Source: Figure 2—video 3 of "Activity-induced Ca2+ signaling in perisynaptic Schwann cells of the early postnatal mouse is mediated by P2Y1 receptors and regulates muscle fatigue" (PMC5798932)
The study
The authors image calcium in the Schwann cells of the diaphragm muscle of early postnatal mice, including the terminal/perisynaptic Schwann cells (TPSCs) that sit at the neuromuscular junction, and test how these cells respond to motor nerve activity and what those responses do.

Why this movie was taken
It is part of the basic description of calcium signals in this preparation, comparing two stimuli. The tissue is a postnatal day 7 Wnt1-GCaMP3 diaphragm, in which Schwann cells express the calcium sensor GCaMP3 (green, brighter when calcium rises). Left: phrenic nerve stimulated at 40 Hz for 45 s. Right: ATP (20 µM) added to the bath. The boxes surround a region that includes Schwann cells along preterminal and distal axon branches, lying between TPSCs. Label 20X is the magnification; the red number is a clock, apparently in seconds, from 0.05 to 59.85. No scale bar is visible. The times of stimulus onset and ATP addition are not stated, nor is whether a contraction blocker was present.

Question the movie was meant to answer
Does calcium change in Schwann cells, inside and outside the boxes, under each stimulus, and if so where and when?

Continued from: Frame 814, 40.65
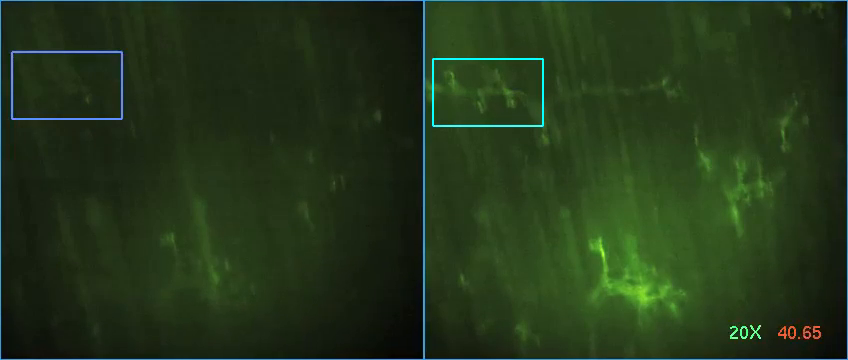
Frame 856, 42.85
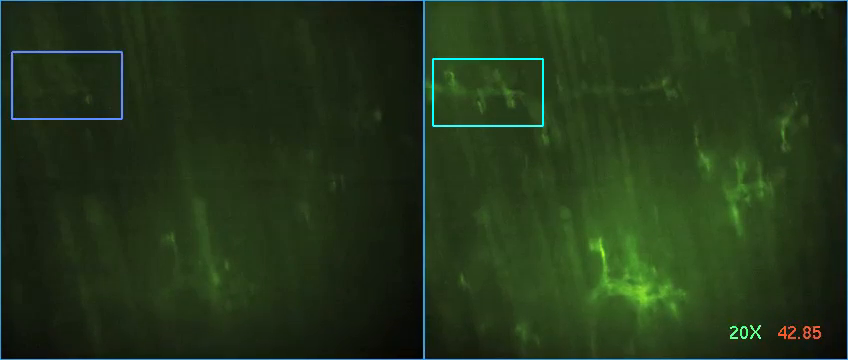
The second, weaker calcium rise continues in a few nerve-stimulated TPSCs, while most fall to near rest. Between 40.65 and 42.85 s, GCaMP3 climbs slightly further in the small patch of the lower cluster and the one at the lower end of the streak, and a third spot at the cluster's margin starts to reappear. One boxed patch holds, whereas the bright cell and one far-side TPSC lose a little more. If the train is still running, its impulses can still raise calcium in a few TPSCs, but far less than at onset. No axonal strand appears.

Under ATP, the lower cluster and far-side TPSCs hold their signal throughout. The boxed patches remain lit nearly 29 s after onset, and the axonal strand persists, though its stretch beyond the box is slightly fainter than several seconds ago. Thin axonal Schwann cells could be adapting a little sooner than TPSCs, but their weaker signal also makes a small loss easier to notice, so this remains a guess.

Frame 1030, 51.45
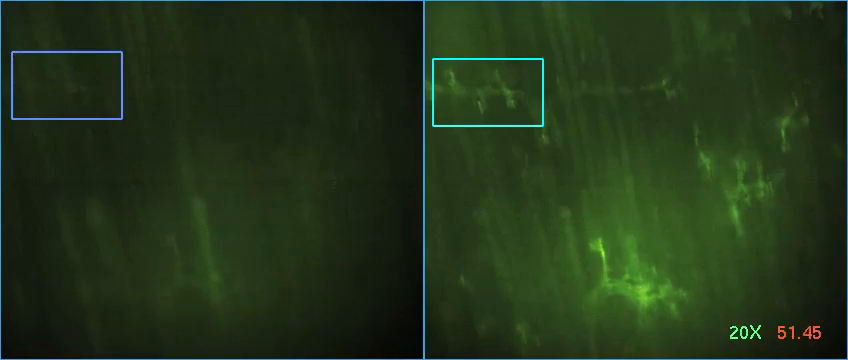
The nerve-stimulated TPSCs have now cleared almost all their extra calcium, after a last, weak resurgence. The small lower-cluster patch peaks at about 43 s and the one at the lower end of the streak at about 46 s. Then, between about 46 and 50 s, these, the remaining boxed patch, the bright cell and several far-side patches fall more steeply and together, to a bare trace. The tissue also shifts very slightly at about 45.6 s, roughly 30 s after the shift that accompanied onset. This would fit firing, or its effect on the glia, ending then; but a 45 s train from 15.5 s would continue past the movie, so the end of stimulation remains uncertain. Most of the earlier decline, in any case, came before this point. The long streak beside the cluster remains, supporting baseline signal or autofluorescence.

Under ATP, far-side TPSCs and boxed patches dim only slightly, but the strand along the lower cluster's edge loses more than a third of its signal. The strand in the box persists with little loss, and its continuation beyond fades somewhat. Calcium maintenance thus differs between stretches of axonal glia, perhaps through local desensitisation or ATP breakdown. The nerve-stimulation box still shows no comparable strand.

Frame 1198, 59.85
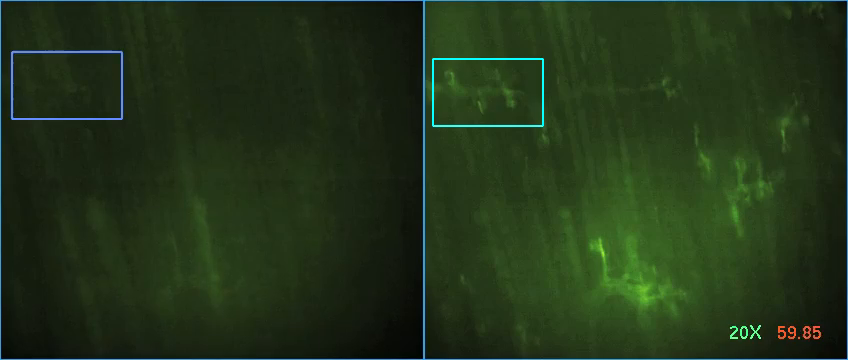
The nerve-stimulated Schwann cells end the movie at rest, while the ATP-treated cells still hold raised calcium. Between 51.45 and 59.85 s, no TPSC fires again after nerve stimulation and no axonal strand appears in the box. A 45 s train begun near 15.5 s would end just after the movie, but firing may have stopped earlier, so this last quiet cannot show how TPSCs behave during continued impulses. Their main decline, before about 42 s, probably did occur during firing.

Under ATP, the lower cluster's edge strand dims further, by about another third, and the far-side TPSCs dim slightly, while the boxed patches and the strand linking them keep nearly the same signal some 40 s after they lit. The strand also persists faintly beyond the box. Such uneven loss fits local receptor desensitisation or ATP breakdown better than bleaching alone.

Overall, nerve firing evokes a transient, mainly TPSC response, whereas ATP also engages axonal Schwann cells in the same field. Those cells can therefore respond, and probably receive too little transmitter during firing, though lower sensitivity or an undetectably small rise remains possible.

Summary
Motor terminals release transmitters that nearby Schwann cells sense, probably through Gq-coupled receptors that release stored calcium; GCaMP3 reports the rise. Both panels show the same field of one muscle, at rest for about 14 s. ATP then activated boxed cells from about 14.1 s, a strand along the axon branch from about 16.5 s and a second strand mainly between 20 and 25 s. Far-side TPSCs joined from about 17 s, and new cells still appeared until about 34 s. Cells farther from the box generally lit later, as expected if ATP spread in gradually.

Nerve firing probably began near 15.5 s, when the tissue shifted slightly. Most TPSCs across the field lit between 16.1 and 16.9 s, peaked near 18–20 s and lost half their signal by about 23–30 s. A few showed a second, weak rise from about 38 s, and nearly all were at rest by 51 s. Waning release, receptor desensitisation or store depletion could explain the main decline. Tissue background also fell, but far less in the ATP recording; companion recordings link such a fall to train length, so bleaching is a minor explanation.

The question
The movie answers where and when clearly. Nerve firing raises calcium in separate TPSC patches inside and outside the box (18.45), which fade by 37.25 apart from a few residual patches and are at rest at 59.85. ATP raises calcium in the same patches and also in strands linking them inside and beyond the box (18.45 to 59.85). At the matching places, the nerve-stimulation recording shows no linking strand, only patches and short processes. Axonal Schwann cells thus respond visibly to ATP but not detectably to nerve firing. Unmarked stimuli, cell identity inferred from shape and a diffuse background limit certainty.

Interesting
First, TPSC calcium follows the presumed start of firing by about 0.7 s, almost together across the field. Companion recordings with trains of 1 to 5 s show a similar lag, and muscles lacking P2Y1 receptors largely fail to respond, so the delay probably reflects purinergic IP3 signalling. Confidence is moderate; recording the stimulus pulses with the images would test it.

Second, a few TPSCs regain calcium weakly at 38–46 s, then the residual signals fall together between 46 and 50 s, just after a slight tissue shift at 45.6 s. The rise could reflect refilled stores or recovering release. The fall could mean that firing ended after about 30 s, although 45 s is stated. Confidence in the fluorescence changes is good, in their cause low; a marked stimulus would decide.

Third, TPSCs fade at different rates: several boxed patches early, the bright cell late. Under ATP the second strand fades while the boxed cells hold. Terminals may differ in release, or glia in stores or receptors. Pairing endplate recordings with calcium imaging, then adding ATP late in the train, would separate weak release from unresponsive glia.

